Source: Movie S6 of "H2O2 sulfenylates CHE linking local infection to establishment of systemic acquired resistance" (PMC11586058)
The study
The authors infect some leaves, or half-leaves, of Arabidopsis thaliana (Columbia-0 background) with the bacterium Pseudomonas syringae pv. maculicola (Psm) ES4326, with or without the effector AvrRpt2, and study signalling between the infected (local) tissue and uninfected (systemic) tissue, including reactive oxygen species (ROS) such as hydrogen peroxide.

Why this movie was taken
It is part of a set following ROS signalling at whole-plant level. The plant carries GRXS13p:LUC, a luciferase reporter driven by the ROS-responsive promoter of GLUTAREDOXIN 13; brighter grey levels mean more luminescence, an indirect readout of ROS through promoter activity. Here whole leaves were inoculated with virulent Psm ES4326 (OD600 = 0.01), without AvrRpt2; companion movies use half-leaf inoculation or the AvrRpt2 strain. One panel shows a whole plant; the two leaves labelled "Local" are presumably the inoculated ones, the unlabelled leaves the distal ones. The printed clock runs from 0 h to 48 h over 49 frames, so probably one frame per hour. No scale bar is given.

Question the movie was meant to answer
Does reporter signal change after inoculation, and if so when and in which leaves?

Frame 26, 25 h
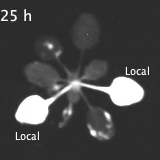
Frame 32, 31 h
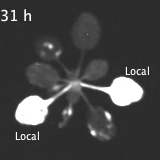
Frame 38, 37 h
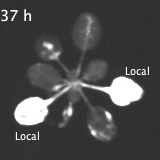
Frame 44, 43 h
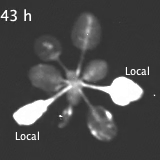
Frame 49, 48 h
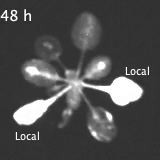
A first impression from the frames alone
Transient vein signal appears to shift from leaf tip toward the stem, opposite to an incoming systemic cue. Seen: the blade is smooth at 35 h. At 37 h the midrib is lit most strongly toward the tip, at 41 to 42 h it is a nearly continuous line reaching lower in the blade, at 43 h a compact focus sits near the petiole base, and by 48 h the midrib has faded. Inference: the maximum may travel from tip to base at leaf scale over about six hours. That could mean export from the distal leaf (a phloem-directed or relayed cue) or a tip-to-base gradient in cell maturity that sets response time. If real, a distal leaf could become a secondary source, because the flanking leaves ignite just afterwards. The petiole also brightened early, so direction is unproven.

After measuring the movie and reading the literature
Distal leaf vein lights together, not tip-to-stem
In one uninfected leaf the midvein switched on along almost its whole length, and at the foot of its stalk, within about an hour, with a brighter outer half and one patch in the lower blade that filled in later, so the movie does not show a signal travelling from leaf tip to stem.

An uninfected leaf that suddenly shows a glowing midvein invites the question of which way the news is travelling. The first reader saw the upper leaf light near its tip, then lower, then at the foot of its stalk, and proposed that it exports a cue toward the stem. The tests that would settle this, removing the leaf, imaging faster and imaging a mock plant, cannot be run on these files. Among six uninfected leaves measured in two plants, none shows a clean tip-to-stem order.

The events themselves are mostly there. The blade is even until 35 h; at 36-37 h the midvein brightens sharply while the flanking blade hardly changes. The outer half is stronger at first, the lower blade peaks at 40-43 h, and a focus at the stalk base peaks at 42-43 h.

Timing does not support travel. Half-rise falls within about an hour in five of six positions along the blade, and the stalk base is no later than the tip. This holds for three line widths and two baselines. Against this reading, one lower-blade band lags by 1.5-2 h, a fixed threshold is crossed one frame later in the lower blade, and peaks drift down it by 1-3 h. Yet the tissue below the lagging band is earlier, and the centre of the rise moves only two pixels. A sweep faster than the hourly frames is not excluded.

The method can see movement: the right flanking leaf lights over nine hours from stem end to tip, the opposite direction. In Movie S5 the top leaf lights from both ends, the lower-left leaf partly so, and the lower-right leaf reaches its tip last. The two AvrRpt2 plants show no comparable vein line in the frames and rise maps viewed.

Time of day may help set the onset. The largest hourly rise between 26 and 46 h falls at 36 or 37 h in four of four plants, but in two it follows a dip at 35 h. It is also far smaller than this vein's doubling. This remains an inference.

The right flanking leaf starts one to two hours after this leaf, but order alone does not make one leaf the source of the other.

The paper reports only arrival times and proposes H2O2 relay without mapping it within leaves. Vein-associated systemic responses are known from jasmonate-reporter imaging and wound calcium waves. What is left is a description: one late, largely synchronous, distally stronger vein response in one leaf, cause untested.

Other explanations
1) Basipetal export or relay from this leaf to flanking leaves (reader's idea), about 0.05. For: the distal midrib is brighter first, and the right flank's stem end begins to rise at 37-38 h, 1-2 h after this leaf. Against: petiole base on by 36 h; mid-petiole shows no later passage; the flank rise precedes the 42-43 h petiole focus. The decisive test, removing the leaf, cannot be run.
2) Tip-to-base maturity gradient in response time, about 0.12. For: one-frame threshold order and later lower-blade peak here; in S5's top leaf half-rise goes from 31.1 h near the tip to 35.3 h mid-leaf, and S5 lower-left from 35.6 to 37.7 h. Against: petiole bases are early; S5 lower right and both S6 flanking leaves go the other way. S5 pixels approach clipping, so its half-times may be biased early; its top tip value (23.7 h) is an older bright spot.
3) Display or camera step mistaken for onset, about 0.03. For: background rises 43 to 51 (S6) and 47 to 57 (S5) at 36 h, correlated 0.98, so they probably share exposures or processing. Against: the rise survives background subtraction and is confined to the vein.
4) Uneven luciferin, thickness or crown glow as main cause, about 0.05; plausible for the distal bias, untestable here.

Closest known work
Nearest: PMC12830360 (opened), JISS1::LUC imaging of systemic immunity; signal appears in the infected leaf's petiole at about 3 hpi and adjacent leaves at about 4 hpi, mainly in central vasculature and epidermis of systemic leaves. Same: luciferase, systemic immunity, vein-associated response in uninfected leaves. Differs: ETI, hours not days, different promoter, no response to virulent bacteria; the passages read give no tip-to-base order.
PMC13491305 (opened): review summarising that work.
PMC12411437 (opened): wound calcium waves enter a systemic leaf by the vasculature, then spread between veins. Same: vein first. Differs: seconds, calcium, wounding.
PMC3180652 (opened): DIR1 expressed in midveins and phloem of systemic leaves; static staining, no direction.
PMC11586058 (source, opened): H2O2 relay proposed, not mapped in a leaf.
LEFT AS NEW: only the descriptive detail that a late (36 h) GRXS13p:LUC midrib response in one leaf is synchronous and distally stronger. Searches found no report of tip-to-stem travel; they cover titles and abstracts of open papers only.

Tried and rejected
Leaf movement as cause of the shift (ridge and outline tracked, under about 1 px). Background/display step as the whole effect (survives subtraction). Dependence on line width or baseline (none). The fixed bright pixel on this midrib near row 34 was left out of the bins in checks. Centroid velocity rejected: only 2 px of movement. A straight-line slope of half-time on position (0.039 h per px) rejected because one bin drives it and the next bin reverses it. The first draft said the 36 h step was shown in all four plants without noting the dip at 35 h in S3/S4; this is now narrowed. Movie S1 was opened but not used: it is a dye-stained single leaf.

